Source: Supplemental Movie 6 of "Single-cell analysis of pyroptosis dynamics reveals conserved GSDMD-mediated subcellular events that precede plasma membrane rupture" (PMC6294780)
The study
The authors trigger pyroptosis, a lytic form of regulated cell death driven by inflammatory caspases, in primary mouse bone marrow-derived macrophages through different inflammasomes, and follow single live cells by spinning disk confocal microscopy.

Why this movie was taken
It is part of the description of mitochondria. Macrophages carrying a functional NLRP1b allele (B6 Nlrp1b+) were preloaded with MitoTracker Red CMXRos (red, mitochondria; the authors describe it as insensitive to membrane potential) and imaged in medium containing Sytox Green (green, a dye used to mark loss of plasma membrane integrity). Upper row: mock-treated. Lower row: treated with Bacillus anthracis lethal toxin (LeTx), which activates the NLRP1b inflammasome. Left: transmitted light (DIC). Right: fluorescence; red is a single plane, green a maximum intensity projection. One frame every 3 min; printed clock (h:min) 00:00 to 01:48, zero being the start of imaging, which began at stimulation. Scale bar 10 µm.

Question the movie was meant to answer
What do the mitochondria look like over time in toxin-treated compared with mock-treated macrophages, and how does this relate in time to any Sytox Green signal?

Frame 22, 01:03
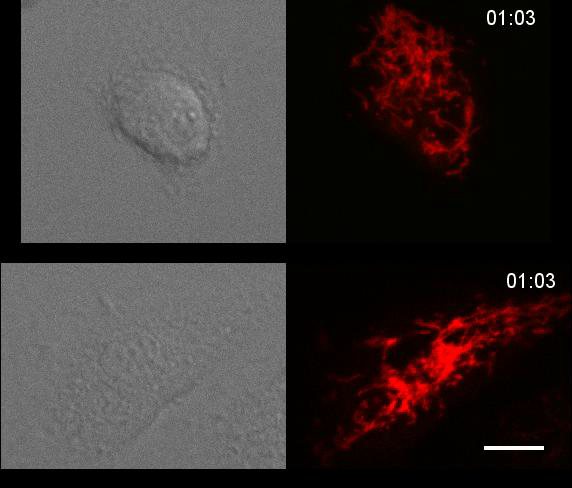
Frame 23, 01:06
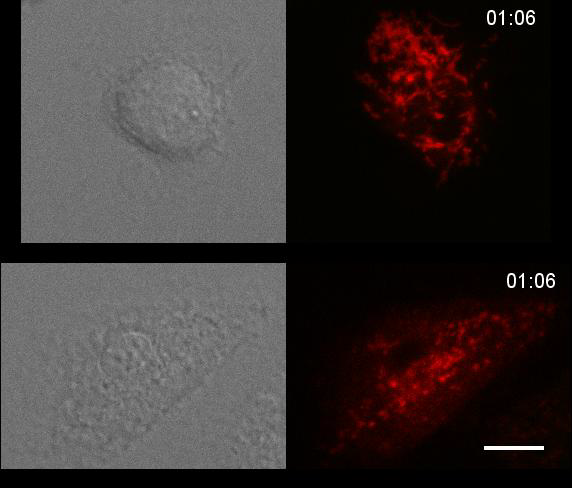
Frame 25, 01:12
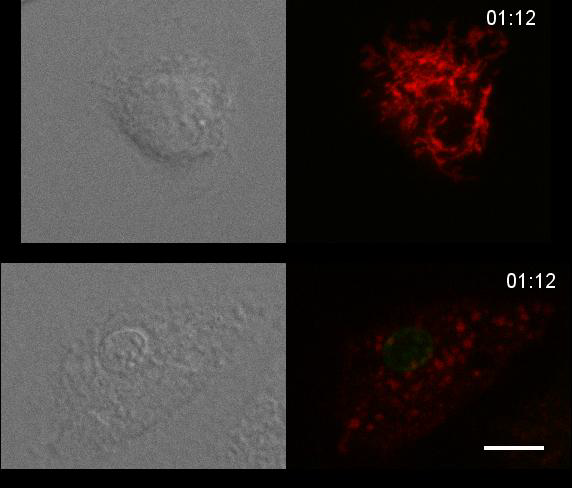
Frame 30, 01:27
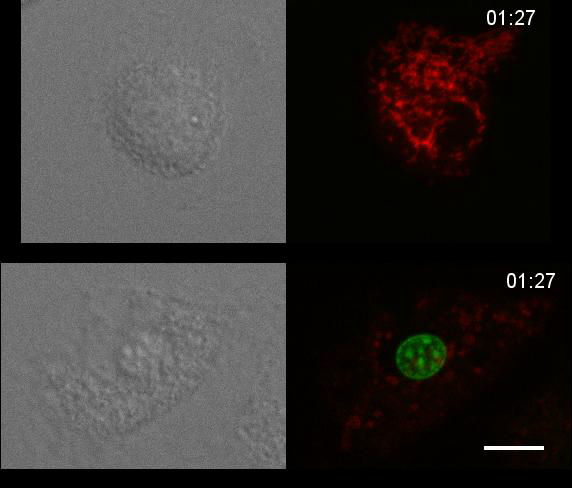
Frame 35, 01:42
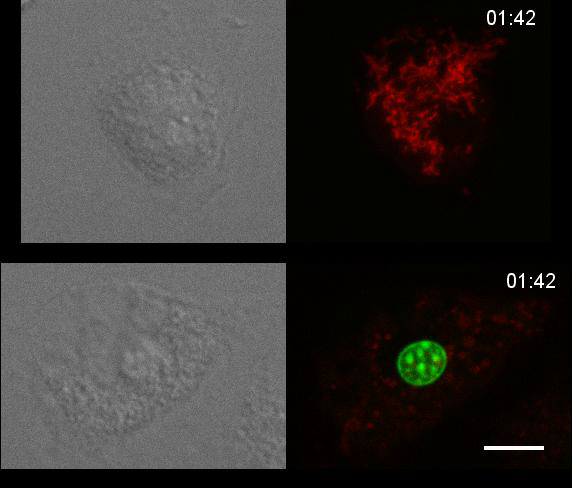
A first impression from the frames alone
A coordinated second step 9-15 min after first dye entry. Several changes cluster between about 01:18 and 01:27. Sytox starts rising faster, the smooth arc of a low bulge appears, the sharp DIC nuclear rim disappears, the nucleus shifts toward mid-cell and the mitochondrial dots dim further. Simple filling through a constant pore population would not predict such a cluster. A second permeabilization stage, such as more pores or active membrane rupture (NINJ1 is known from later work), or a mechanical release, is possible (inference). Gradual DNA binding or a focal shift could explain parts of it.

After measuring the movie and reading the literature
One dying macrophage balloons and its nucleus shifts
In one of six dying macrophages examined, about twelve minutes after a death-marking dye first entered, a smooth clear bulge formed on one side and the nucleus moved about 3.5 micrometres away from it; this looks like ordinary ballooning and does not show a second membrane-opening step.

What cannot be tested comes first. A second permeabilisation needs larger probes, loss of cytosolic protein, a membrane marker or a Ninj1 or glycine comparison; this movie has none. Its one supporting sign, faster Sytox uptake, holds only if displayed brightness is linear: the doubled rate (ratio 1.94) falls to 1.11 under a 0.6 power transform and 0.87 under 0.45. I therefore do not support that interpretation.

What is seen is a change of shape. Sytox is visible in the nucleus from 01:09. From frame 27 a faint smooth arc appears, and by frames 28-29 the upper-left of the cell is organelle-poor while granular cytoplasm lies opposite. The nucleus moves about 3.5 um away from this zone, beginning between frames 27 and 28, and its crisp DIC outline is lost.

The panel jitters vertically by up to five pixels, including at frames 28 and 30; neighbour cell and mitochondrial dots jitter alike. After subtraction the displacement remains, and neighbour sharpness is steady, so a field-wide refocus is unlikely. A local change in nuclear height or tilt is inferred. Mitochondrial red decays smoothly with no second step, so that part of the report fails. The bulge is seen by eye at low contrast; the granularity measure supports it weakly.

Repetition speaks against generality. The cluster occurs in 1 of 6 cells. Sytox accelerates late in Movies 7 and 2 but not in 9 and 13. Movie 7 has no bulge or nuclear shift. Movie 2, with labelled membrane, shows large blebs growing after dye entry, yet the nucleus stays put and sharp. No other cell loses its nuclear rim. The mean Sytox curve in Suppl Fig 11 (n = 50) decelerates, and Suppl Fig 3 shows no common late step by +9 min.

The best account is one-sided ballooning of an already leaky cell. A bulge with a lasting outline is not evidence of rupture: macrophages lacking NINJ1 also balloon. Why brightness rises faster stays open between growing permeability, display scaling and better capture of a nucleus that moved.

The source paper reports blebs, sequential dye entry and progressive permeability. It does not, in what I read, describe nuclear displacement. Earlier single-macrophage work reported dye entry, rounded membrane extrusions and later lysis. What is left is a small detail in one cell: a nucleus displaced away from a balloon.

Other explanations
1. Discrete second permeabilisation, including NINJ1-type rupture. The tests it needs (larger probes, LDH or cytosolic protein loss, membrane marker, Ninj1-/- or glycine) are absent from this movie and cannot be run. For: linear-display rate doubling in the same frames. Against: the doubling disappears under a plausible display transform; a smooth sigmoid fits as well; no red step; the outline persists; 2 of 4 other cells are single-phase; the paper's mean Sytox curve in Suppl Fig 11 (n = 50) decelerates. About 10%; NINJ1 untestable.
2. Smoothly increasing permeability. For: sigmoid fits, source paper's sequential dye entry. Against: not universal (2 of 4), display-dependent. About 45% as cause of the faster rise.
3. Display scaling, dye-DNA binding, or better capture of a nucleus that moved or tilted. For: gamma test, and a jump at 28-29 exactly as the nucleus moves. Against: Sytox is a maximum projection, and acceleration lasts several frames if linear. About 45% as cause of the faster rise; cannot explain the bulge.
4. Field-wide focus or stage jump. Against: jitter measured and subtracted, neighbour sharpness steady. About 5%, though jitter exaggerates the raw frame-to-frame shift.
5. Coincidence: one cell at 3-min sampling, cannot be excluded.

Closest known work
Nearest: PMC5682879, opened in passages: single mouse BMDMs; Sytox Blue enters, tdTomato loss begins 4-5 min later, lysis several minutes after pore formation; rounded membrane extrusions enlarge after dye influx; larger dyes enter more slowly. Same: staging and post-dye ballooning. Different: RodTox stimulus. Left as new: only the nuclear displacement opposite a bulge, in 1 of 6 cells, not found in the passages read.
PMC9754625, opened in passages: Ninj1 loss or glycine blocks LDH release and leaves ballooned pyroptotic macrophages, so a balloon does not itself mark NINJ1 action.
PMC6294780 (source, opened): blebs, sequential dye entry, progressive permeability.
Abstracts only, not opened: PMC10657445, PMC10611922, PMC12547243.

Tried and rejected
Mitochondrial dimming as part of the cluster: rejected, smooth decay. Sytox acceleration as firm evidence: withdrawn after the display-transform test. Discrete break: not separable from a sigmoid; the break wins in a check (219 vs 225), the sigmoid in a check (-113 vs -107). First neighbour drift estimate was false (box included the fixed panel border), redone in a check, where it exposed the jitter. First tracker's nuclear positions at frames 24-26 were unreliable; a check tracking used. Box granularity only weakly follows the clear zone. Movie 17 not fitted because ethidium and Sytox compete for DNA. Movie 13's early trace was contaminated by tracking on other signal, only the part after dye entry was used. A check also read undocumented folders (other1, 4, 11, 12) that I had not opened; not used as evidence. Printed clocks of Movies 2 and 13 (about 1 and 0.5 min per frame) disagree with legends (3 and 1.5 min); the printed clock was used, so minute values there are uncertain.

